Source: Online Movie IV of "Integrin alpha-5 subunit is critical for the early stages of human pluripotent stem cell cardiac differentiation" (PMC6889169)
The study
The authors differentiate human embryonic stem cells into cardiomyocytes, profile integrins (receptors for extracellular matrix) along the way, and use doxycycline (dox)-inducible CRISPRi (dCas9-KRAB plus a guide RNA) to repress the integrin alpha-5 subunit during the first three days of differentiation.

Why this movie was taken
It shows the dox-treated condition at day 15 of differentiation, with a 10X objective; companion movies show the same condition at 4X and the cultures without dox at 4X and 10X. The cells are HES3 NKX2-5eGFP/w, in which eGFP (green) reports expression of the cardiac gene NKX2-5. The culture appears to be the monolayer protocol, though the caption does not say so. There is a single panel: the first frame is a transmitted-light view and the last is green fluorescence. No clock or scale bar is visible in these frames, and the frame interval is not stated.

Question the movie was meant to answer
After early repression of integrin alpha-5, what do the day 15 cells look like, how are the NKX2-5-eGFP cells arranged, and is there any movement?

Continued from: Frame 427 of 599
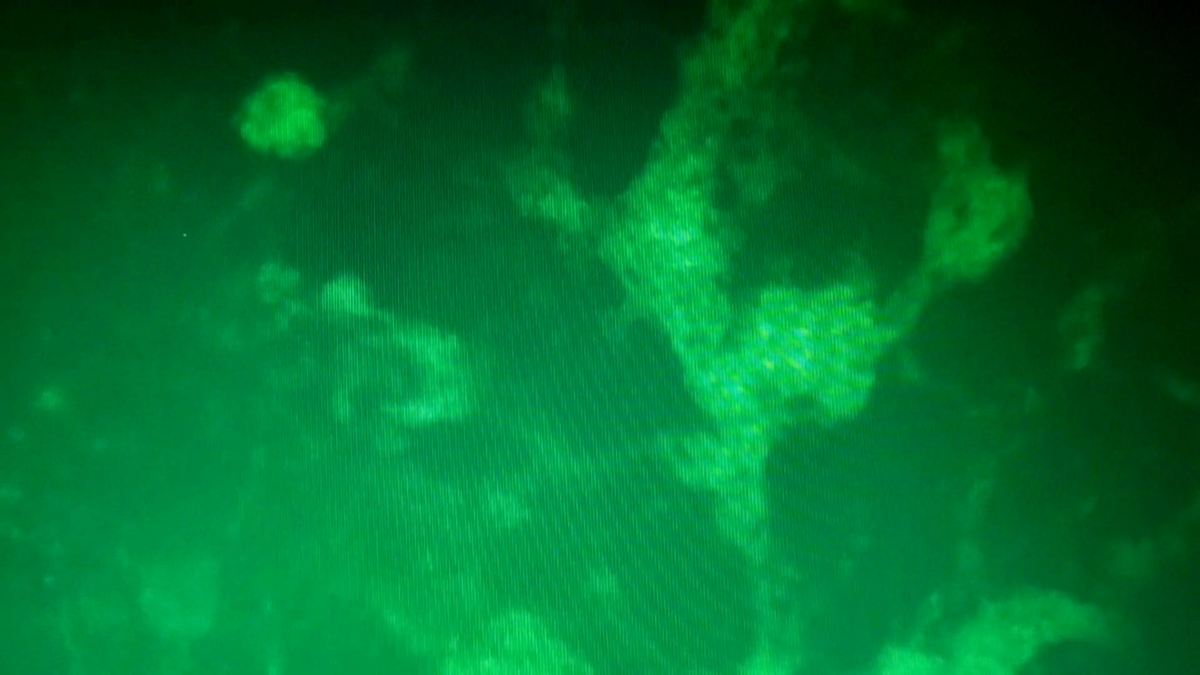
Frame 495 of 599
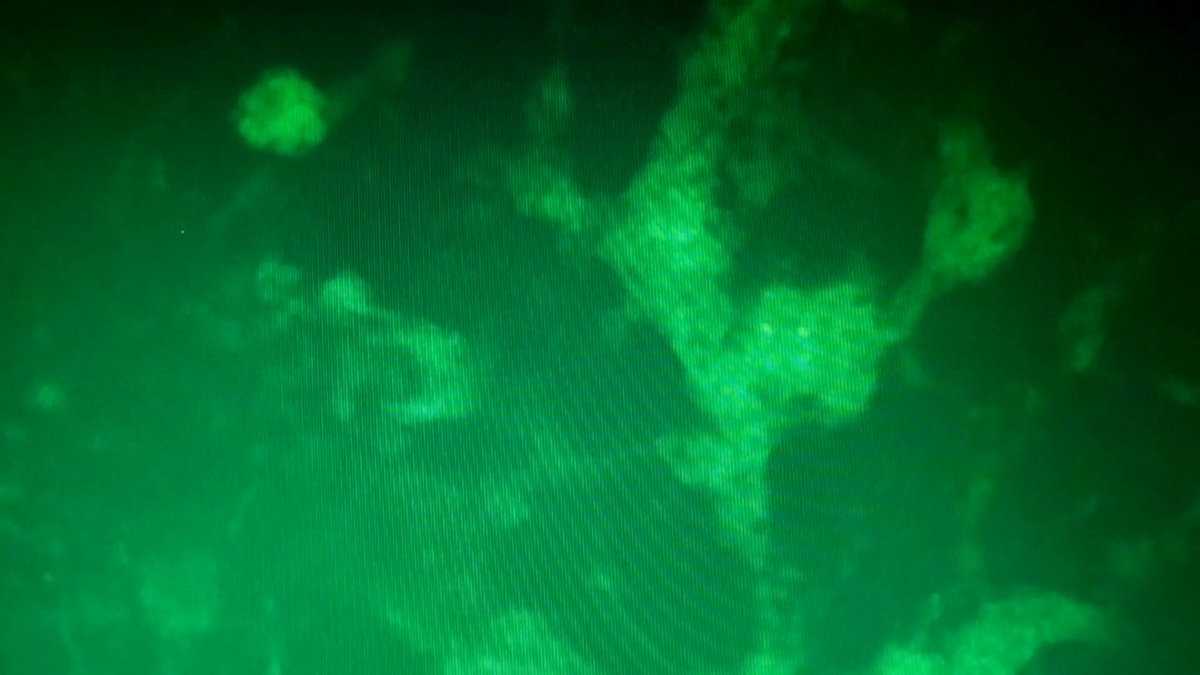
The NKX2-5-expressing tissue beats again near the end of this interval: it rests until about frame 478, shortens to a peak near frame 486, and is more than half relaxed at frame 495. The interval from the previous beat in this view is about 117 frames, the same slow cycle as in transmitted light, roughly four seconds at the assumed 30 frames per second. The two views are separate takes, so the match shows that the rhythm is stable and was not noticeably altered by the excitation light.

The rounded island moves very slightly, but the tiny speck moves with it, so that island shows no contraction of its own that can be resolved. The passing stripes are recording interference, and eGFP reports gene expression, so brightness flicker is no sign of electrical activity. The dim gaps are probably not empty, since transmitted light showed a nearly continuous layer. They may hold cells with little or no NKX2-5 expression that limit coupling to the far islands, but that is a guess.

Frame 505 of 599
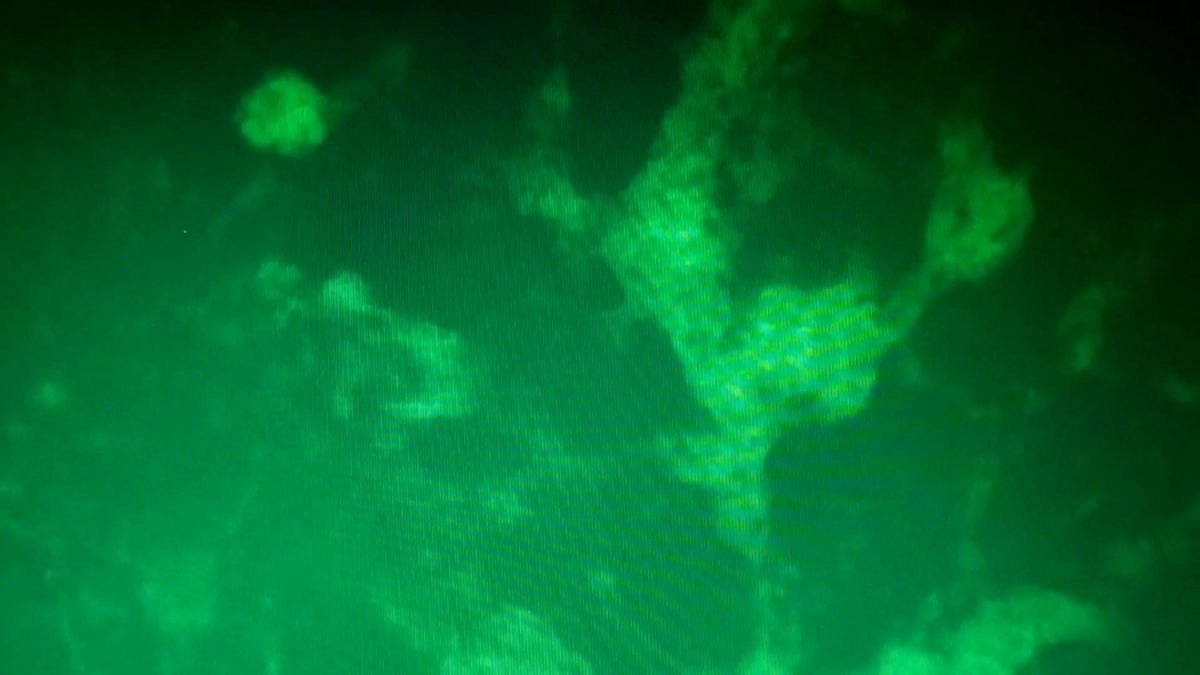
The NKX2-5-expressing tissue completes its relaxation in these frames and returns to rest: the last part of the shortening is released by about frame 500, after which the central cluster, its side lobe and the arm to the neighbouring clump keep their outlines and spacing. The rounded island shifts slightly, but the nearby speck shifts the same way, so a change in view remains likelier than tissue pull.

Through the recording stripes, a faint band of eGFP can be seen running from the side lobe of the central cluster across the gap toward the dimmer patches. Some cells there may therefore express NKX2-5 weakly or lie in a thinner layer, although out-of-focus glow could contribute. This softens the idea that the gaps fully separate the cardiac islands: at least here, they may be joined by a sparse bridge. Whether those cells are electrically coupled cannot be told from this reporter, and the area of the band barely moved during the transmitted-light beats.

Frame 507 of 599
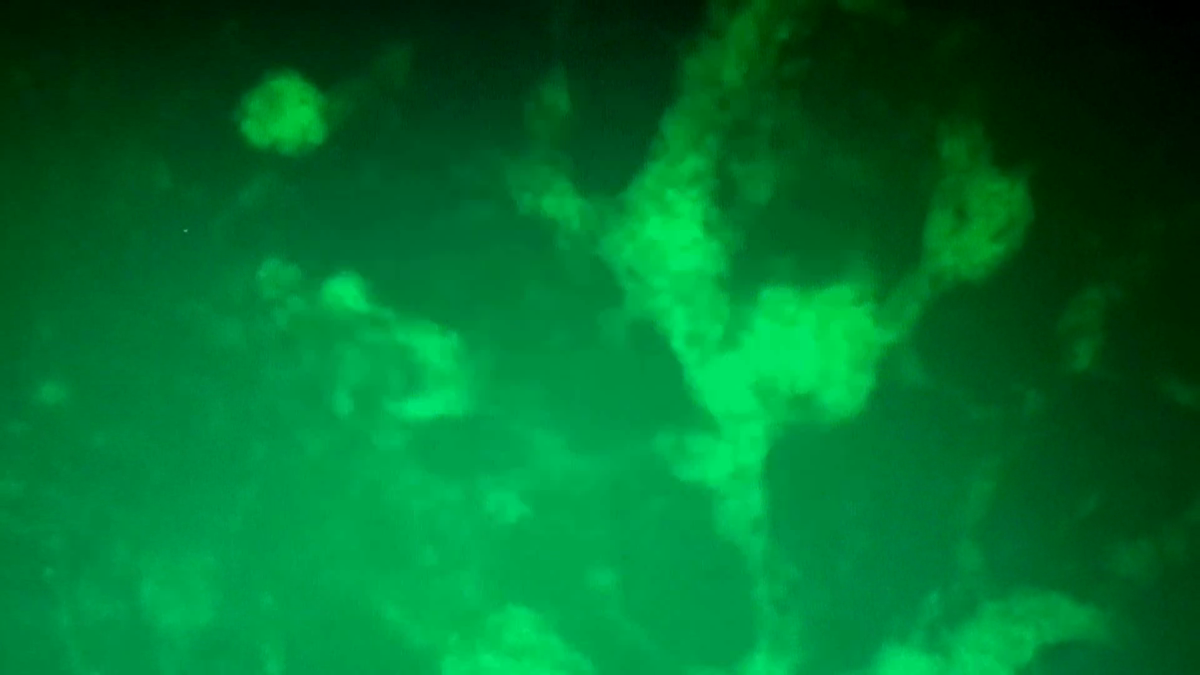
The NKX2-5-expressing tissue is at rest across these two frame steps: the central cluster, the arm to its neighbouring clump and the separate islands keep their outlines and spacing. The reporter looks brighter and smoother at the end only because the recording stripes drop out. eGFP accumulates and decays over hours, so the cells cannot have raised NKX2-5 expression this quickly. At the assumed 30 frames per second, this is less than a tenth of a second and simply falls between beats.

The faint eGFP band between the side lobe and the dimmer patches persists without the stripes, so it was not created by them. It is weak and thins toward the lobe, so a sparse bridge of weakly expressing cells remains possible, as does out-of-focus glow. Either way, cardiac commitment is patchy in this field after early alpha-5 repression, though one field cannot show that the repression caused the patchiness.

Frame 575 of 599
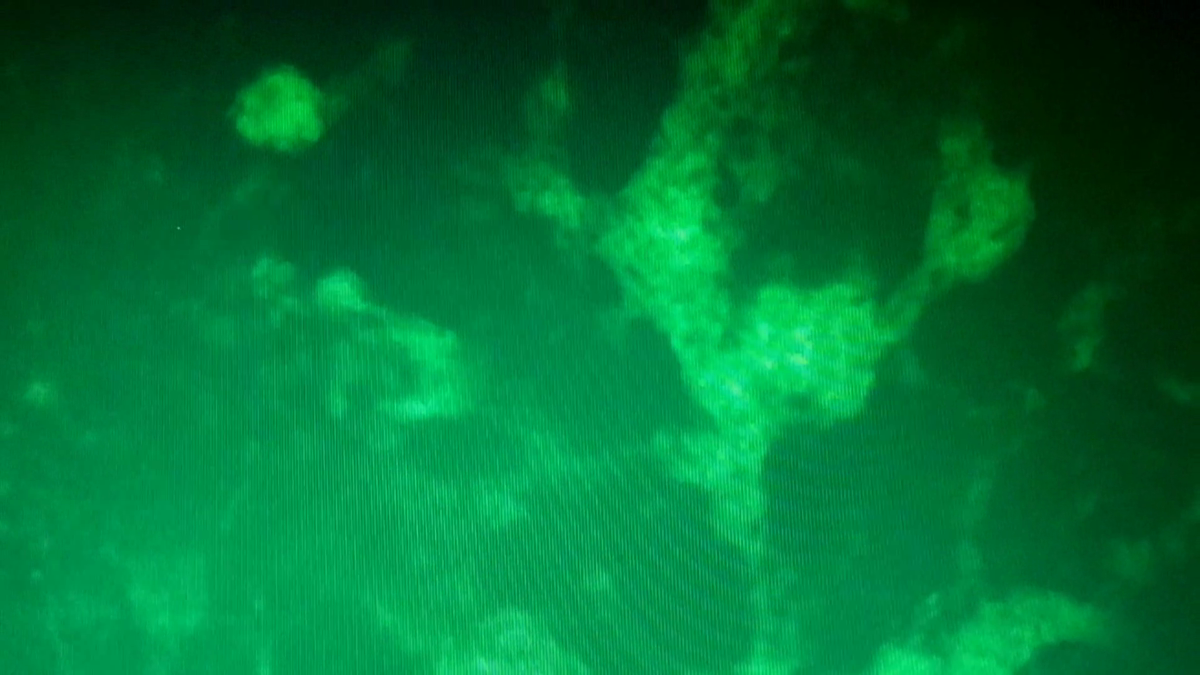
The NKX2-5-expressing tissue rests throughout this interval: the central cluster, its side lobe and the arm to the neighbouring clump show no shortening with the beat's converging pattern. With a cycle near 117 frames and the last contraction starting near frame 478, no beat was due, so the stillness fits the slow rhythm and is no sign that the cells stopped contracting.

The islands on the far side move away from the cluster, return, then move away again and stay there. Contracting cells could in principle pull and release them, but the speck, which is not eGFP, moves in step, and the swings are far larger and slower than anything the islands did in the earlier beats. An uneven shift of the recorded view is therefore likelier than sarcomere shortening.

When sharper, the cluster and its strand look mottled, as expected of closely packed cells with differing eGFP levels or thickness, though the stripes exaggerate the grain.

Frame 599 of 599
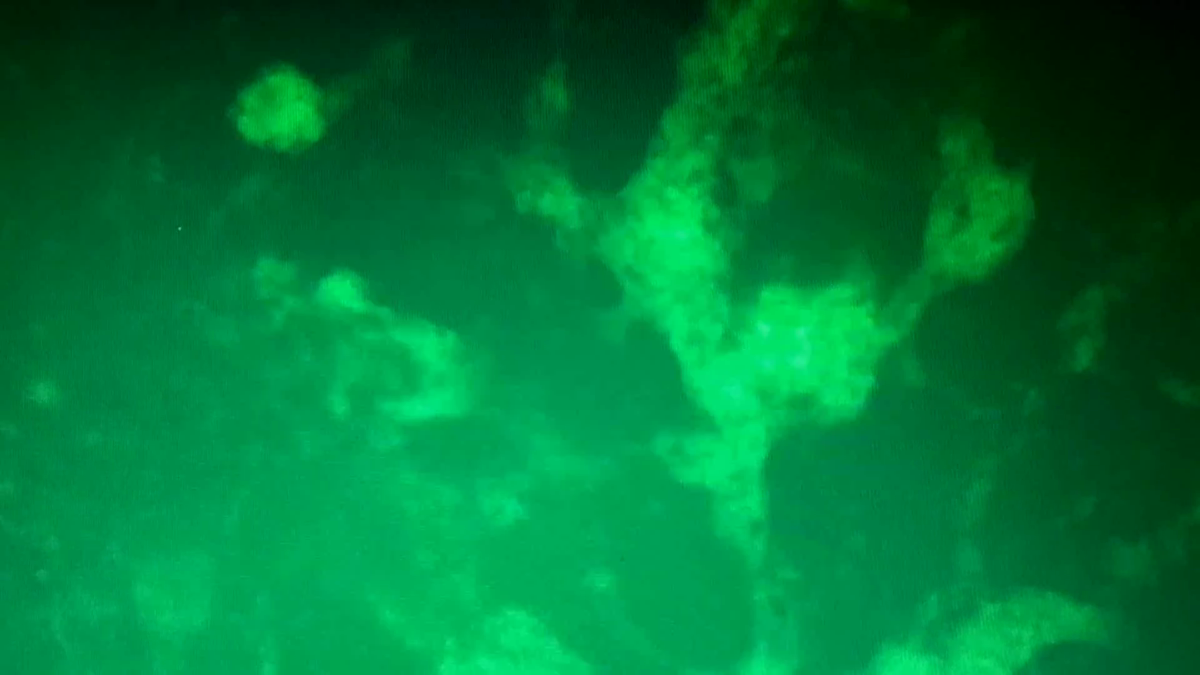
The NKX2-5-expressing tissue ends the movie at rest: the central cluster, its side lobe and the arm to the neighbouring clump keep their outlines and spacing. The last contraction began near frame 478, so at the established cycle of about 117 to 123 frames the next would be due only around the final frames, and its absence is no sign of failure. The far islands move very slightly toward the cluster, but the speck moves with them, so this is again a shift in view.

With the stripes weaker, the faint eGFP band curves around a dim oval area between the side lobe and the curved island. This supports weakly expressing or thinner tissue there, bordering cells with little or no NKX2-5, although out-of-focus glow could still contribute.

At the assumed 30 frames per second, the eGFP view covers about eight seconds and holds two beats. After early alpha-5 repression, some cells still reached the cardiac program and built working, coupled muscle in a branching strand, but with a slow beat and small excursions. Linking the slowness or the patchiness to alpha-5 loss needs measured knockdown and repeated fields.

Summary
Pluripotent cells reach the cardiac program through mesoderm and NKX2-5-positive progenitors, and integrin alpha-5/beta-1 binding to fibronectin is known to shape early mesoderm in mice (PMC3142108). Alpha-5 was repressed for the first three days, so day 15 shows only the lasting outcome. In transmitted light (to frame 358, about ten seconds if 30 frames per second), the cells form a crowded, nearly continuous layer, and part of it beats three times, starting near frames 76, 199 and 317. Each beat repeats the same converging pull of 1 to 3 pixels, with peak shortening after about a quarter of a second and a slower release.

From frame 359, after the switch to fluorescence, eGFP reports NKX2-5 in a branching strand, a dense central cluster, a linked clump, separate islands and faint patches. This pattern was uncovered by the change of view. The tissue that beat in transmitted light lies mainly on the strand, cluster and linked clump, and it beats twice more, starting near frames 364 and 478. The culture therefore contains cardiac-committed cells in a patchy layout that contract together, weakly and slowly.

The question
Answered for this field. The cells form a dense layer, and the NKX2-5-eGFP cells lie in unevenly connected strands, clusters and islands with dim gaps. There is movement: small, regular beats 117 to 123 frames apart, about 15 a minute if 30 frames per second. The far islands barely move in the beats; their larger slides in fluorescence are shared with a speck that is not eGFP, so they come from the recorded view. In the no-dox 10X companion, the eGFP sheet is nearly continuous around dim holes and beats about every 25 frames with much larger movement. That contrast fits a lasting contractile deficit after early alpha-5 repression but is not proof: the dox 4X companion shows wider eGFP sheets than this field, knockdown is not shown here, and these are single fields.

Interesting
1. The slow rhythm may not be a general effect of dox. In the companion contraction recordings (labelled 60 frames per second), the dox field moves every 44 frames and the control every 41, but the dox movement is about seven times smaller. Weak contraction may be the more consistent difference, with rate depending on whether a field contains pacemaker-like cells. Confidence is moderate; calcium mapping and beat counts in many fields would test it.

2. The strand and the linked clump peak together in each beat, so they are probably coupled through the narrow arm, while the far islands show no clear beat. Islands of cardiac cells may be isolated by NKX2-5-low tissue, or lack mature sarcomeres. Confidence is moderate for coupling, low for the cause; connexin-43 and troponin staining with calcium imaging would distinguish them.

3. A faint eGFP band joins the central side lobe to dimmer patches and is visible from the start of the fluorescence view. It could be weakly expressing cells bridging islands, or out-of-focus glow, and its area barely moved in the beats. Confidence is low to moderate; confocal imaging with troponin staining would tell.

